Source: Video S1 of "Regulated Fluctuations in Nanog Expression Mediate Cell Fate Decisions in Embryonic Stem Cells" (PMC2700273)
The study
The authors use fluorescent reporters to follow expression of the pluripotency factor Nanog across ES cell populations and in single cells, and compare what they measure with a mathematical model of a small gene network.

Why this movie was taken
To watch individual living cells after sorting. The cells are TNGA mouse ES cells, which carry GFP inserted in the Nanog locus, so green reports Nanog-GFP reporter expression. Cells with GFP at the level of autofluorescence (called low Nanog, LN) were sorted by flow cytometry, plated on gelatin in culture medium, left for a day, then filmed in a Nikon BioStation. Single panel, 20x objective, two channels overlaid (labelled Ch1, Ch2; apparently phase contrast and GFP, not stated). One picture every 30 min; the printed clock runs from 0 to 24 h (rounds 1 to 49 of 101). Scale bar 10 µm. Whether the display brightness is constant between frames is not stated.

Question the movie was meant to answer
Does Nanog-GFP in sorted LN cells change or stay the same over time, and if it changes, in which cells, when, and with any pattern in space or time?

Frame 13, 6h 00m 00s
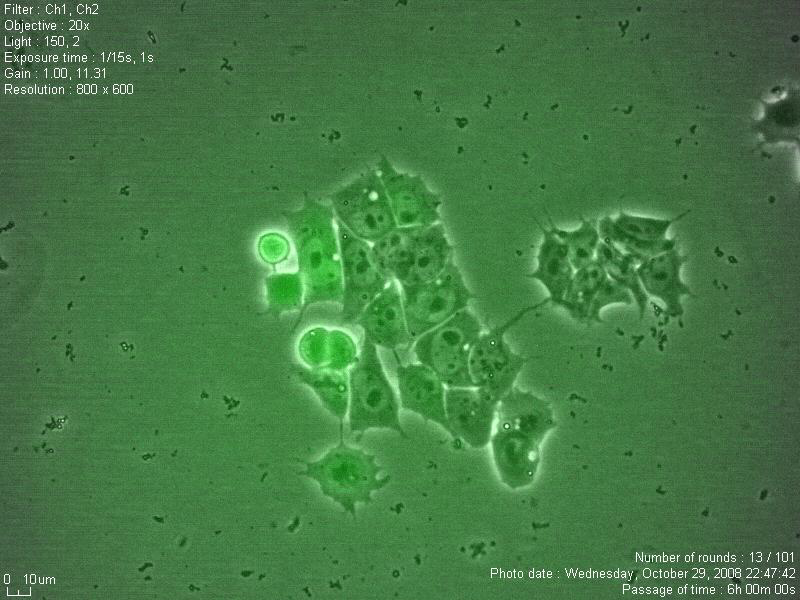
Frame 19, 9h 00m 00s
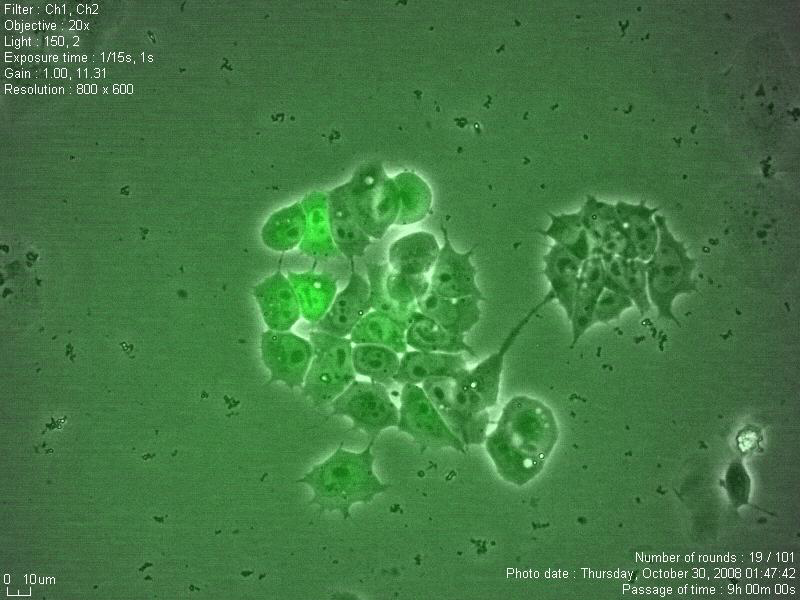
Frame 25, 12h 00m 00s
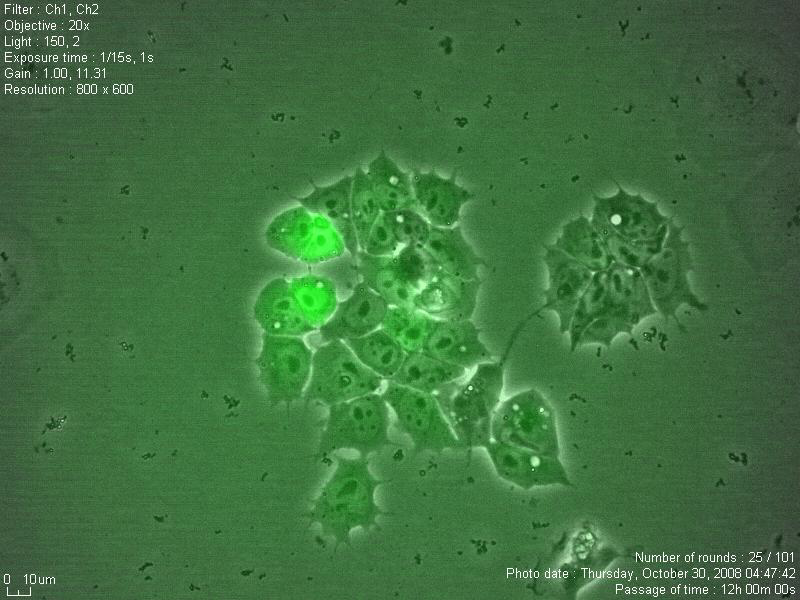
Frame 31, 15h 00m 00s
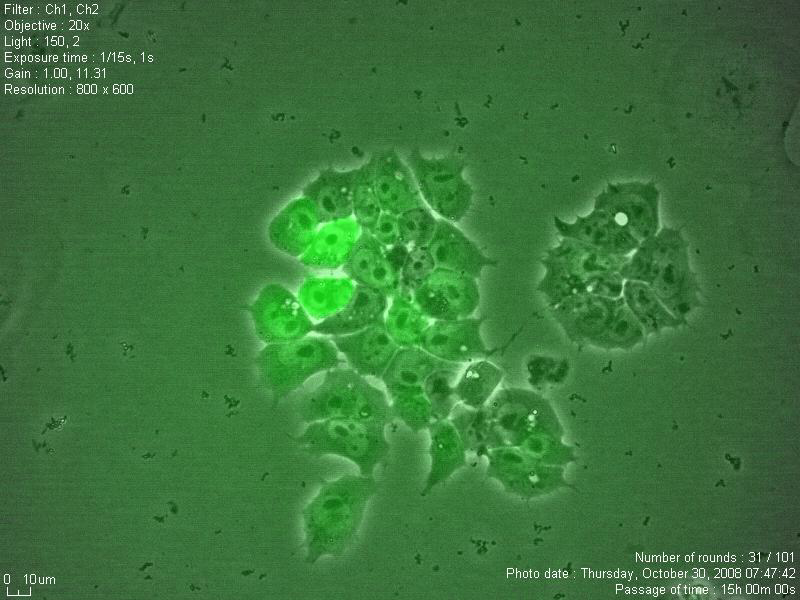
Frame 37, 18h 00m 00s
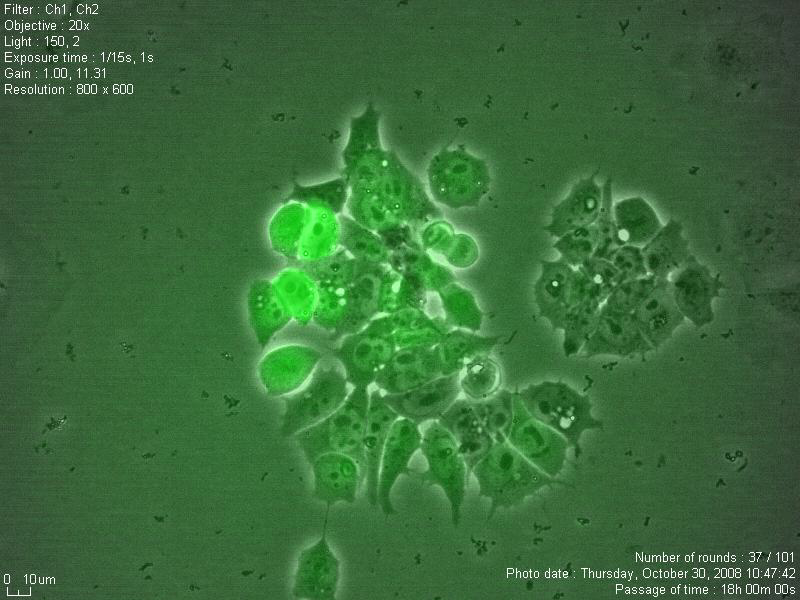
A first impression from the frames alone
Reporter rises in a limited burst, then levels off in mid-cycle in both sisters. The frames and notes show both sisters gaining two and a half to threefold between 8.5 and 12 h, then levelling off at about 12.5-13 h, long before they round at 20 h. TNGA GFP is reported to show no decay over 6 h (PMC3602340), so a flat total is hard to explain as synthesis balanced by GFP loss. It fits better with Nanog-locus output falling sharply after a pulse. That would make leaving the low state a transient, self-terminating episode, as in an excitable network, rather than a stable move to a new high level. Saturation in the upper sister, bleaching and a slow overall fall in brightness could imitate a plateau.

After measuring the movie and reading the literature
Bright cells' "plateau" is largely a display ceiling
Two sister stem cells seem to stop gaining green Nanog reporter signal half-way through their cycle, but their displayed green is held at a picture-wide limit from about 15 h and probably earlier, so the movie cannot show that the gene was turned down.

What counts against me first. The decisive tests would need raw fluorescence images and a bleaching control, which are not available. And at the time when the levelling-off begins (11-14.5 h) my ceiling tests are mixed. The upper sister is plainly clipped, with 38-55% of core pixels at the top of the green scale through most of that time, but the lower has at most 19%; the sisters' changes do not agree, and their cores are no flatter than dim cells.

The finding rests on one pair of sisters, born at 8 h on the left flank. Both brighten after birth (2 of 2). Core signal rises from about 160 to 186-190 by 11 h, and totals grow at least 2.0-fold and 1.65-fold by 12.5 h, less than the claimed 2.5- to 3-fold. Brightness then levels off in both.

From 15 to 20.5 h (12 frames) that level behaves like a limit of the picture. The sisters differ by one unit and change together (r = 0.92). Their cores are flatter (3.8-4.8) than 67 dim peaks in the same frames (10.0). Most telling, their changes follow the transmitted-light brightness of bare substrate (r = 0.90-0.93), but not the green background or dim colony cells. A Nanog gene has no reason to do that. Of six other objects near the top, two come within four units of a sister and four stay 7-10 below. Where the limit arises is untested.

Whether reporter stops accumulating is unknown. Near-ceiling area grows from 1429 to 2503 pixels between 12.5 and 15 h and totals rise more slowly, but spreading contributes, and the lower cell's measured total does not rise from 15 to 17.5 h. Two less bright neighbours show no burst that stops below the ceiling; they rise late.

The premise that TNGA GFP is stable for 6 h is correct (PMC3602340), but a limited signal cannot give a transcription rate. A self-ending high pulse also reverses the source model: simulated traces show a stable high level with brief low dips and a fast return (Figures 3C and 7), and most sorted GFP-positive cells stay positive for two days (Figure 4B). A true arrival at that level would also plateau, without self-termination.

The paper prints frames of this movie in Figure 5A and describes rapid onset; I found no single-cell trace. Video S2 does not repeat the transmitted-light link (0 of 1).

Verdict: a real rise; a plateau whose late value is set by the display and whose onset is probably, not certainly, so; no support for self-terminating Nanog output.

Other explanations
1. Nanog-locus output falls sharply after a pulse (first reader), about 8%. For: slope of measured total falls after 12.5 h, 23.5 to 11.7 k/h and 15.9 to 6.1 k/h; lower sister is little clipped at onset; TNGA GFP does not decay in 6 h (PMC3602340). Against: clipping also lowers the slope; from 15 h the values follow transmitted light.
2. A real arrival at the high-Nanog level, with dilution by growth and spreading slowing the brightness, about 20% for the onset. For: the paper's model predicts a fast return to a stable high level (Figure 3C); area grows 947 to 1409 and 957 to 1246 px by 12.5 h. This would not need self-termination. Against: clipping in the upper sister.
3. Bleaching cancels synthesis, about 5% as main cause. For: green background falls 59 to 43. Against: dim colony signal does not fall with it (87 to 95-99 in frames 31-40). No bleaching control exists.
4. Per-frame gain without clipping, about 7%. Against: dim cells and background do not share the changes, and bright cores are flat.
5. Compression alone, about 5%. It flattens blocks, but dim cells in the same frames are less flat (10.0 against 3.8-4.8).

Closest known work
PMC2700273 (opened): nearest; same movie. It reports fast LN-to-HN onset and an excitable model with low-side pulses. Nothing biological is left as new; what is added is that displayed brightness of its brightest cells is limited and cannot give kinetics.
PMC3602340 (opened): TNGA GFP shows no decay over 6 h of translation block, Nanog half-life about 2 h. Supports the reader's premise.
PMC5479053 (opened in passages): how Nanog reporters distort Nanog dynamics; a reporter-biology caution, not display clipping.
PMC9638859 (opened in passages): high NANOG represses Nanog through ERK; nearest known mechanism for falling output, no matching single-cell trace in the passages read.
PMC3565777 (opened in passages): TNGA population distributions with attractor states; no such trace in those passages.
PMC5833898 (opened in passages): Nanog-promoter GFP in sister pairs measured before division; no plateau in those passages.

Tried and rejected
Repeated frames: 49 distinct files. Saturation of the final green byte as sole cause: rejected, lower sister. Per-frame global gain: rejected. First flatness control on dim cells was mixed and is replaced; the repeat works in frames 31-42 but fails in 23-30. Late ceiling correlations extended to the onset window: failed for agreement between sisters; transmitted-light link lower cell only. Less bright left neighbours: stay about 100-120 until frames 30-32, then rise to 152 and 166, so 0 of 2 show a burst that stops below the ceiling. Ceiling in Video S2: not decisive.

